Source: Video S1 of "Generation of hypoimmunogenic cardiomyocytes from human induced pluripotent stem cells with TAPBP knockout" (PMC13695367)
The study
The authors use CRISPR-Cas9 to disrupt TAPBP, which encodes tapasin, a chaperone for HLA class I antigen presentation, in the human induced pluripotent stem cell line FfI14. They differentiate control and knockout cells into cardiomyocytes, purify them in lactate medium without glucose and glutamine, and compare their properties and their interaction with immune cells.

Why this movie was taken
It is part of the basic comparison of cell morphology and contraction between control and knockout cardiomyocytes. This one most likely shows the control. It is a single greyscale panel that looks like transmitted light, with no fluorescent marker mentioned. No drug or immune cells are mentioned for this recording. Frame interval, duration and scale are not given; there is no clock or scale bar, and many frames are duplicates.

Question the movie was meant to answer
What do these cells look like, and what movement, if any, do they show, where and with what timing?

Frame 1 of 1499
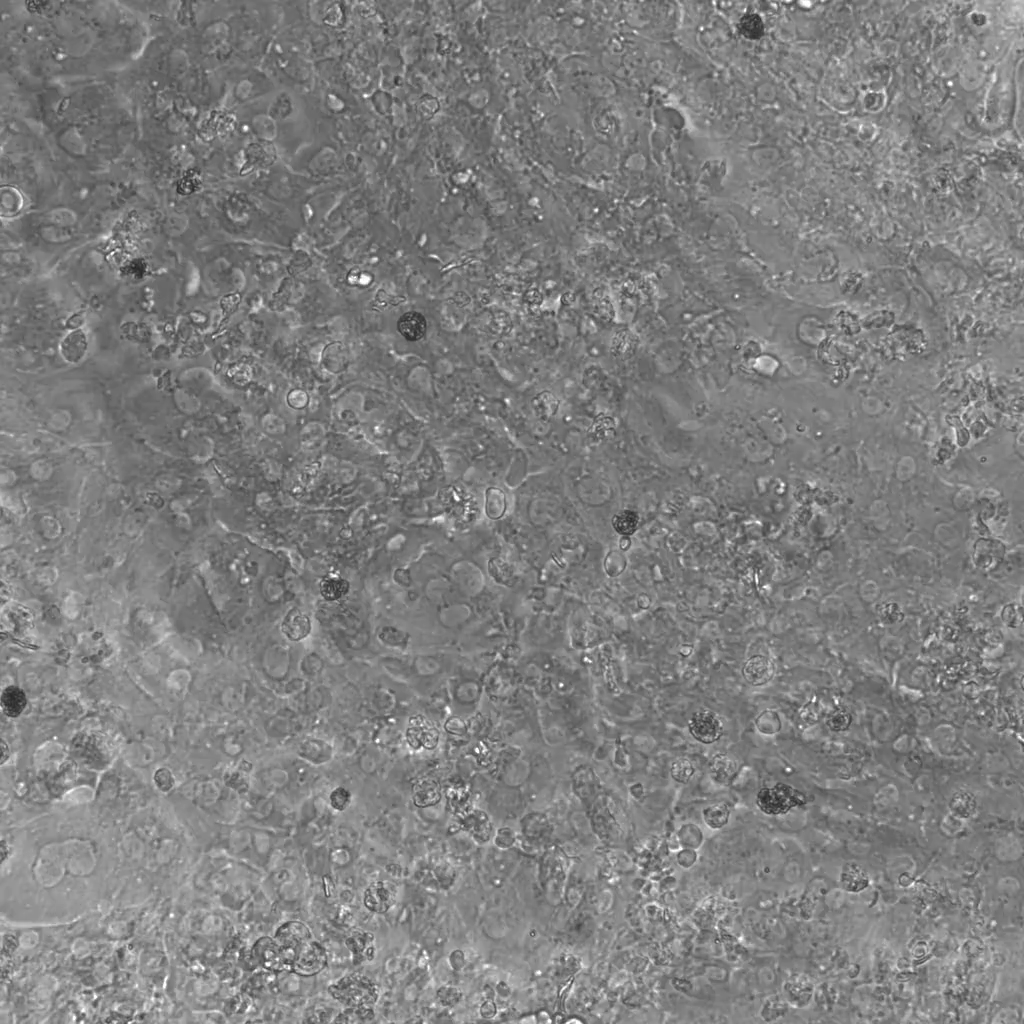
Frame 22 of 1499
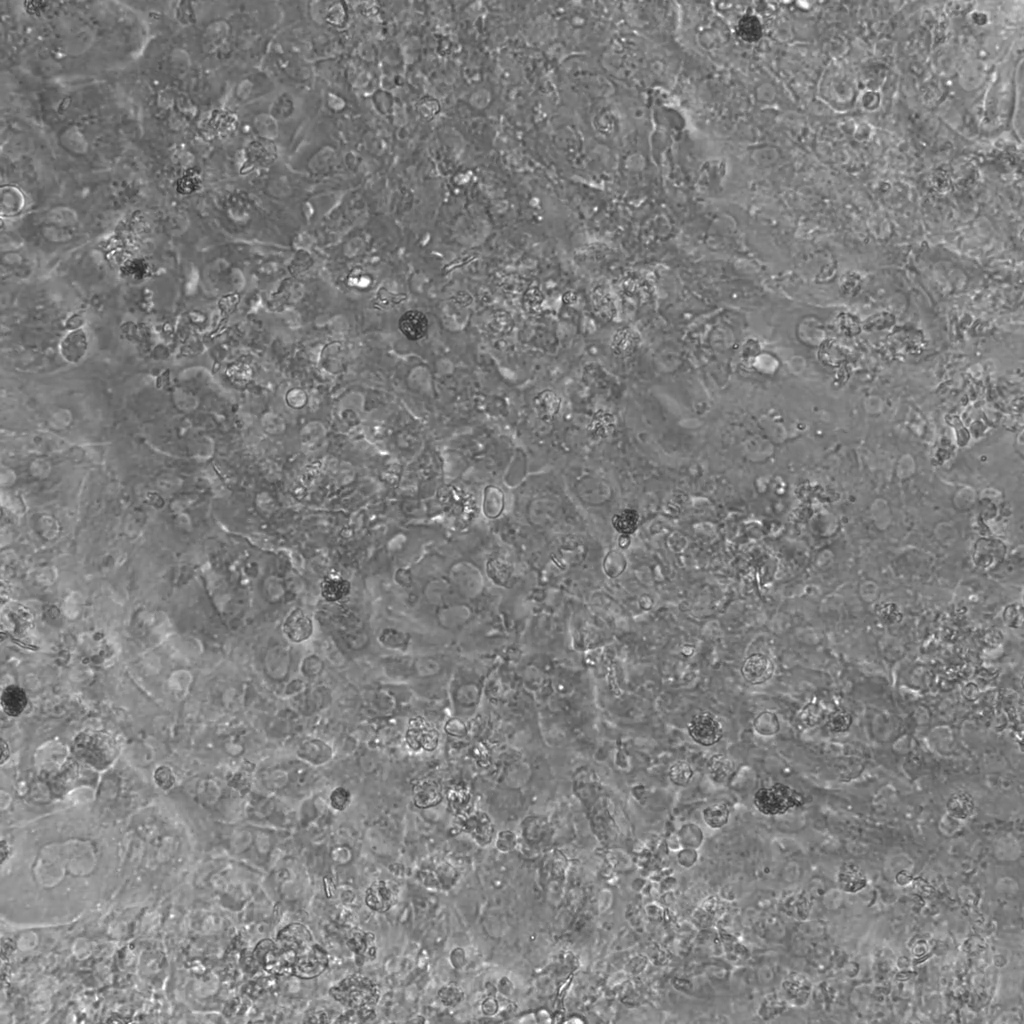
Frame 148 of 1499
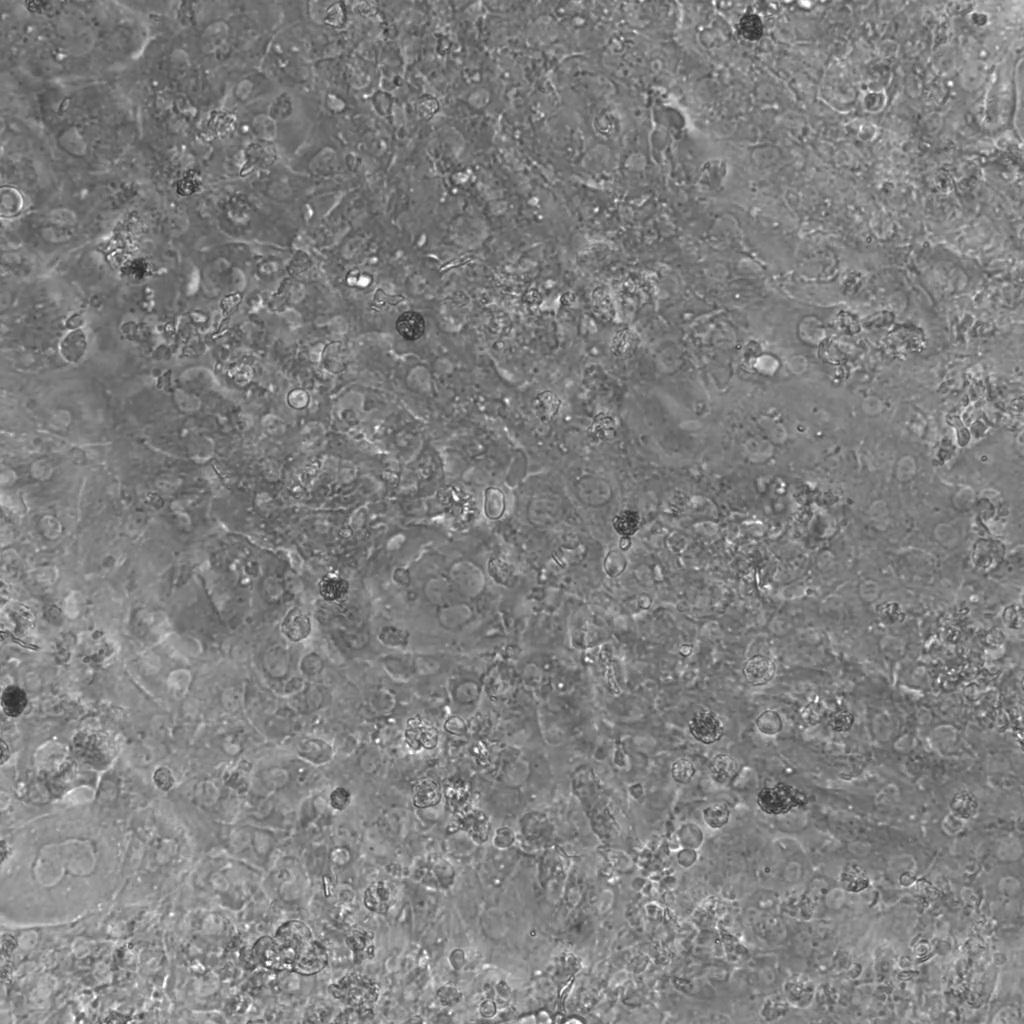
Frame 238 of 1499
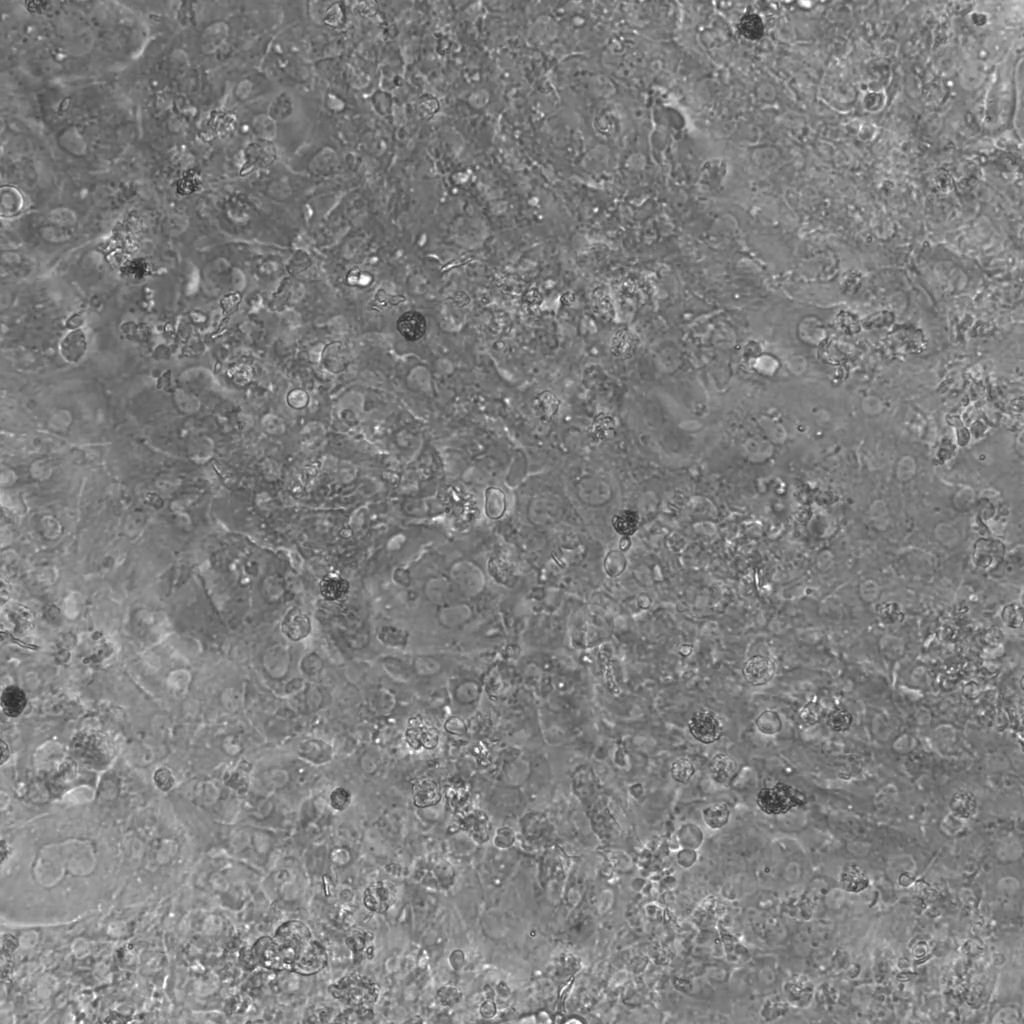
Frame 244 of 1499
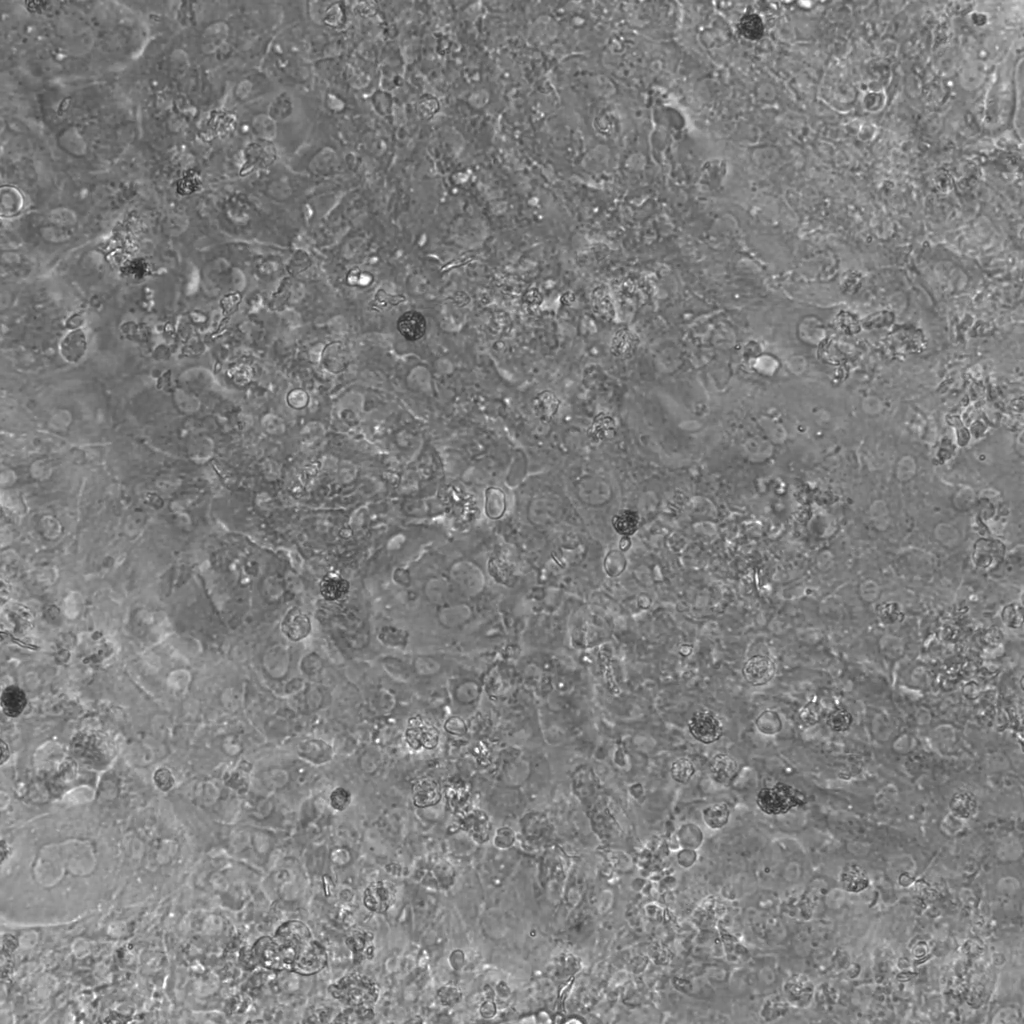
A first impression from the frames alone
Each beat uses two successive deformation maps: the middle is pulled one way, then reverses past rest during the plateau. The frames and earlier tracking show the central sphere moving first toward the clump's side. It then crosses its resting place and moves toward the opposite dark sphere, which comes to meet it, while most of the field stays displaced. The sequence repeats in all five beats. A uniform twitch should retrace a single path. Inference: cell groups differ in how late they develop force or how long they hold it, so the middle is in a tug-of-war. A scalar contraction trace would hide this, or could read the reversal as relaxation.

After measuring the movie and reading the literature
Heart-cell sheet reverses direction within each beat
In a sheet of lab-grown human heart cells stuck to a dish, some spots are pulled one way at the start of each beat and then dragged back past their resting place before it ends, probably because neighbouring patches pull with different timing, a behaviour of a kind already reported for such sheets on stiff plastic.

Two limits come first. The cause cannot be tested here, because there is no calcium, voltage, force or staining for this field. And the most direct mechanical test of a tug-of-war, patches swapping between shortening and being stretched, found little or no excess over chance: 77 of 882 control sites against 60 expected, and 50 of 847 against 45 in the knockout.

The movement itself is real. The dark sphere near the middle goes about 2 px right by 80 ms after onset, crosses its resting place, and ends about 3 px left, while the dark sphere at upper left comes toward it. This is seen in 5 of 5 beats, 3 of them complete. A second tracker agrees, and subtracting whole-field motion leaves the reversal. A synthetic sheet scaling one map up and down did not reverse, except in its last weak frames, where the tracker lags.

The description needs narrowing. By the plateau only 83 of 657 control sites have changed sides in all complete beats; one component holds 73% of the motion. The larger change comes in relaxation, when 259 of 604 sites lie opposite to their onset displacement and the two maps are uncorrelated. The bright pair hardly reverses.

Cells in such a sheet are joined to each other and tied to a stiff floor, so shortening in one place must stretch another. Onset spreads over tens of milliseconds, but peak shortening of different patches spans 100 to 920 ms, which favours regional differences in strength or timing. Against a strong version, relaxation timing differs by only about 70 ms across sites and is weakly clustered. Uneven adhesion or recoil remains possible.

The knockout field also reverses: 53 of 568 sites by the plateau and 193 of 492 by late relaxation, although its late map stays closer to its plateau map. One field per genotype supports no comparison and no claim about other cultures.

The source paper does not describe this in the passages read. Its Fig S3B plots speed from what are very likely these two recordings and shows a split relaxation peak. I had linked that split to patches releasing in turn. My own speed trace cannot support this, because its split disappears once compression ripple is smoothed.

The behaviour is known in kind. Huethorst and colleagues reported multiphasic, beat-constant, locally varying contraction with uniform action potentials on rigid plastic, and modelled strong cells stretching weak ones. What remains new is the signed reversal past rest and an onset-unlike late map, a modest refinement.

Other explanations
1. Stage or camera motion (<1%): mean and affine removal leave it.
2. Video compression (about 2%): jumps every ~250 frames and a 12-frame ripple exist, but the reversal is 5 px, lasts hundreds of ms and keeps its beat phase.
3. Focus or out-of-plane motion seen as displacement (about 5% as main cause): texture match median 0.95 and a centroid tracker agrees; not excluded locally.
4. Conduction wave alone (about 3%): onset spread is tens of ms.
5. Uniform force with uneven substrate adhesion or elastic recoil (about 15%): cannot be separated here.
6. A single map that only scales: refuted by 259 of 604 sites and by the synthetic control.

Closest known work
PMC9299844 (Huethorst 2021, opened), nearest: hiPSC-CM monolayers on rigid plastic show multiphasic, beat-constant contraction with near-synchronous start, uniform action potentials and variation over about 100 um; areas that contract twice sit beside areas that contract once; largely abolished by detachment or soft gel; model has strong cells stretching weak neighbours, then the balance turning. Left as new here: the signed reversal past rest and an onset-unlike late map, which the passages read (scalar MUSCLEMOTION) do not show.
PMC7511828 (Izumi-Nakaseko 2020, opened): motion vectors; contraction order differs from excitation order, two relaxation peaks, possible passive stretch. No mid-beat reversal in passages read.
PMC6895104 (AR-DIC 2019, opened): strain maps with compressed centres and stretched flanks. No reversal in passages read.
PMC13574337 (eLife 2026, search listing only, not opened): sarcomere-level heterogeneity.

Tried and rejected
Registration does not remove the reversal. Single scaled map rejected. Genotype-specific effect rejected. Exactly two maps rejected. Conduction delay alone rejected. My earlier reading that our own mean speed shows the split relaxation peak is withdrawn: the number of peaks changes from beat to beat, and smoothing over the 80 ms codec period leaves one peak in 7 of 7 beats. Swapping of shortening and stretch between patches was tested and not supported.

